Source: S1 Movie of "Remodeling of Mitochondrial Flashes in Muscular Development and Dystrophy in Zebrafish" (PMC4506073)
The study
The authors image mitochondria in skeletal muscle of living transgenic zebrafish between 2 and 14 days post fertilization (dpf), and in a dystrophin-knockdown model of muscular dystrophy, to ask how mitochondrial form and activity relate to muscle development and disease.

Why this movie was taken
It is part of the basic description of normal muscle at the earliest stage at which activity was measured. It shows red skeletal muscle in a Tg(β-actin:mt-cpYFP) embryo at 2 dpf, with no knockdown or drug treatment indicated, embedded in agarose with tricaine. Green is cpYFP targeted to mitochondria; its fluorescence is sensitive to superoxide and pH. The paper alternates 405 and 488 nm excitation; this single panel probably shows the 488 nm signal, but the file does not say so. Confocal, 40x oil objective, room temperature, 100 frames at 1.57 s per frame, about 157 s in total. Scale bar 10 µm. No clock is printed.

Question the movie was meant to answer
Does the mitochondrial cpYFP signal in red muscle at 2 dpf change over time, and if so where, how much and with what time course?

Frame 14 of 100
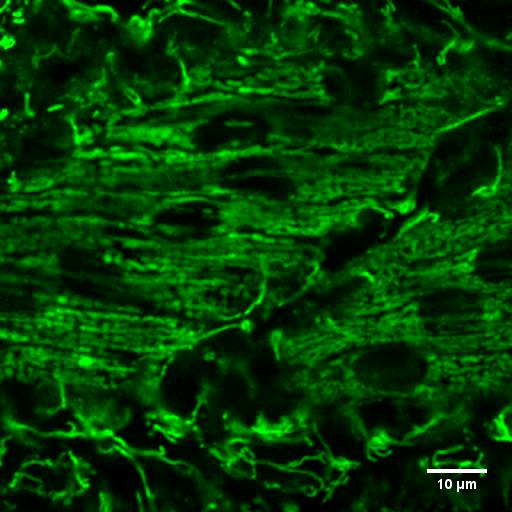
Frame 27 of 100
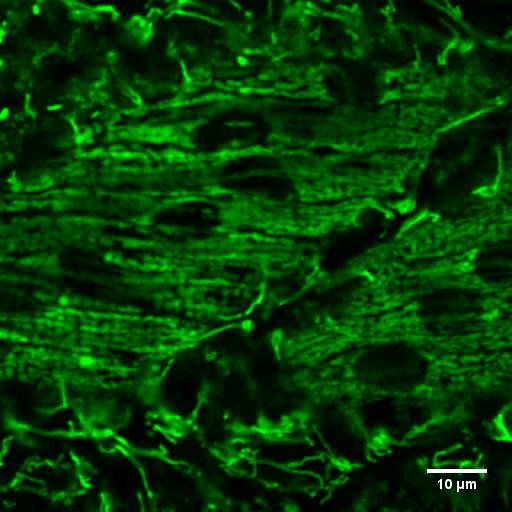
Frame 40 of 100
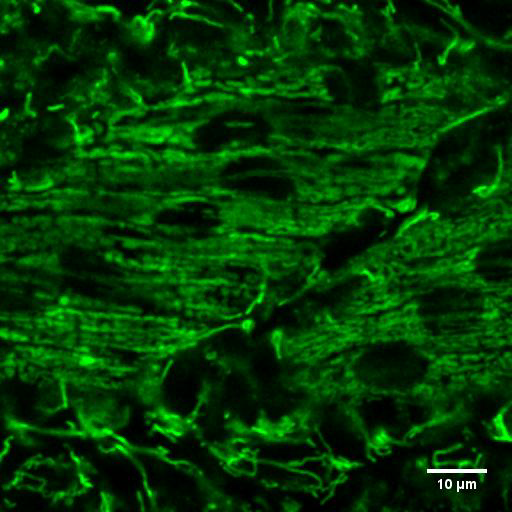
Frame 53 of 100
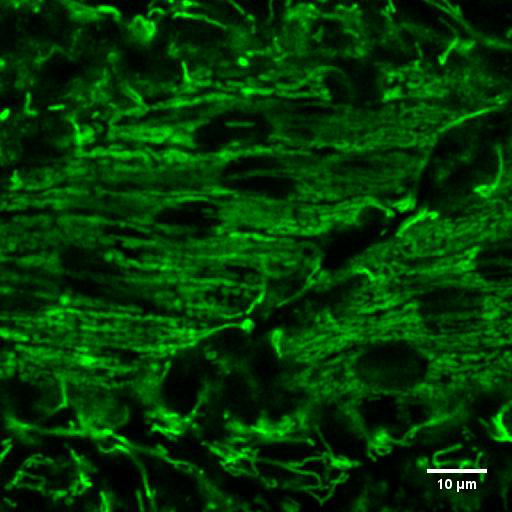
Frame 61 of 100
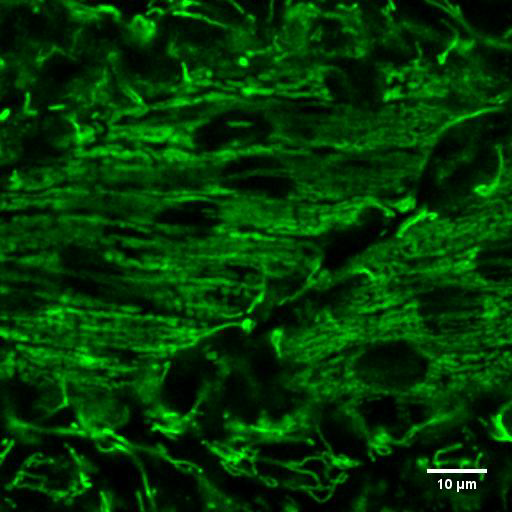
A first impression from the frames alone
Many mitochondrial rows at one fibre end flash as a unit. Seen: mitochondria over about 80 µm² or more step up within one frame (near 50 s), climb for about 8 s, fill the fibre's width and stop at its lateral borders; those near the cleft roughly double. Established: mitoflashes usually involve one mitochondrion or a small cluster, and the mouse muscle clusters cited in the notes reach only about 18 µm². Inference: embryonic slow fibres may contain large electrically or physically coupled mitochondrial domains, or a local calcium or metabolic signal in the fibre may recruit them all.

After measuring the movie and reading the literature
Many mitochondria in one muscle fibre flash together
In one living two-day-old zebrafish embryo, mitochondria across the width of one muscle fibre end brightened almost together, peaked about 8 seconds later and then dimmed below their starting level; the paper already plots part of this event, and grouped flashes like it are known in mouse muscle.

This is one event in one fibre of one embryo. Between frames 32 and 33, mitochondria at one end of a slow fibre brighten; most climb until frame 38, about 8 s later, and then collapse. Of 47 responding tiles, 31 share the onset frame and 31 the peak frame; the rest are spread over neighbouring frames. The rise fills the fibre's width and stops at its borders, with neighbours changing by about 3% or less. At a low threshold it covers about 50 µm² at onset and 90-100 µm² at peak, against 5-16 µm² in control regions. Doubling applies only to the brightest spots near the cleft.

Movement is a poor explanation: shifts are below a pixel, and in the paper's own boxed row 405 nm light barely follows the rise. The other rows have no published 405 nm control. Four copied frames (62, 67, 79, 89) lie outside the event.

The source already plots the brightest row of this event (Fig 2A,C) but does not say that many rows act together. The first reader's size argument fails. The 18 µm² limit comes from one study of normal mouse fibres, whereas by half-maximum area mouse fibres average 20 µm² and denervated ones 83 µm². Flashes across a whole fibre diameter and arrays that ignite together are in print. By half-maximum area this event measures only 4-13 µm², inside the paper's wild-type range.

Coupling is untested. Reticulate mitochondria at this age and flash spread between touching mitochondria make it plausible; unequal amplitudes, spread onsets and a late-decaying row argue against one continuous lumen. A shared local signal would look the same at 1.57 s per frame.

One extra feature is weaker. As this flash ended, the non-flashing remainder of the fibre dimmed by about 11% and stayed dim. That drop is the largest among 5,170 overlapping box-and-time samples, and texture was preserved, arguing against a large focus change. But it followed only 1 of 6 flashes examined, part of the fibre above stepped up in the same frame, contrast fell slightly, and there is no 405 nm record. Its cause is unknown.

Verdict: a real, large mitoflash of a known kind, partly shown in the source, with one unreplicated remote dimming. Interest is low to moderate.

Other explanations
1) Movement or focus (about 5% for the flash): small shifts, neighbours nearly unchanged, 405 nm nearly flat in the boxed row. Flash-region texture itself changed (correlation 0.88 against 0.97 earlier), which fits the swelling the paper describes but could include motion.
2) Independent flashes overlapping by chance (about 10%): against, shared onset and peak; for, 16 of 47 tiles do not start at frame 33 and 16 do not peak at 38, and the paper's diary has two marks near 47-49 s.
3) Shared calcium or metabolic signal (about 30%, overlapping the best explanation): unequal rows with a common start and stop. A patch at x about 310 stepped up about 18% some 11 s earlier. No calcium record.
4) ROS-induced ROS release: proposed for large flashes in denervated mouse muscle. No travelling wave resolved, though the area grows over frames 33-38.
5) Tricaine silencing resembling lost calcium transients: speculative.
6) Light-induced activity: cannot be tested.

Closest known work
NEAREST: PMC5387329 (opened): adult mouse FDB, mt-cpYFP, mean half-maximum flash area 20 µm² in sham and 83 µm² in denervated fibres, cell-wide ROS-induced ROS release discussed. Same kind and larger by the same metric; it removes the first reader's 18 µm² ceiling. Differs: adult, isolated fibres, pathology.
PMC4506073 (source, opened): same event, one row plotted.
PMC8304904 (opened, passages): flashes 'sometimes even throughout the whole diameter of the myofiber', under pathological conditions.
PMC4589561 (opened, passages): neighbouring arrays in mouse muscle 'ignite and extinguish synchronously'.
PMC2946926 (opened, passages): coherent units up to 18 µm² with matching depolarisation; uniform rise inside a unit, unlike here.
PMC3981180 (opened, passages): pH flashes spread between contiguous mitochondria without matrix exchange; a mechanism, not muscle.
PMC6862566 (abstract opening only): mitochondrial calcium in contracting zebrafish embryonic muscle.
LEFT AS NEW: an untreated embryonic fibre showing the fibre-width form, and one possible remote fall.

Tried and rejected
Drift, saturation and repeated frames were tested and do not explain frames 33-42. The automatic flash census of S1 was rejected: drift, copied frames and twitch gave 392 components. Half-maximum area was computed and went against the 'unprecedented size' reading. Remote falls were sought after five other flashes without a clear match. The six-flash list was hand-picked, and one (near x155, y108) stayed 8% up afterwards, so it may not be a typical flash. Nine literature searches and a tenth gave no report of the remote fall in titles or openings; this is not proof of absence.

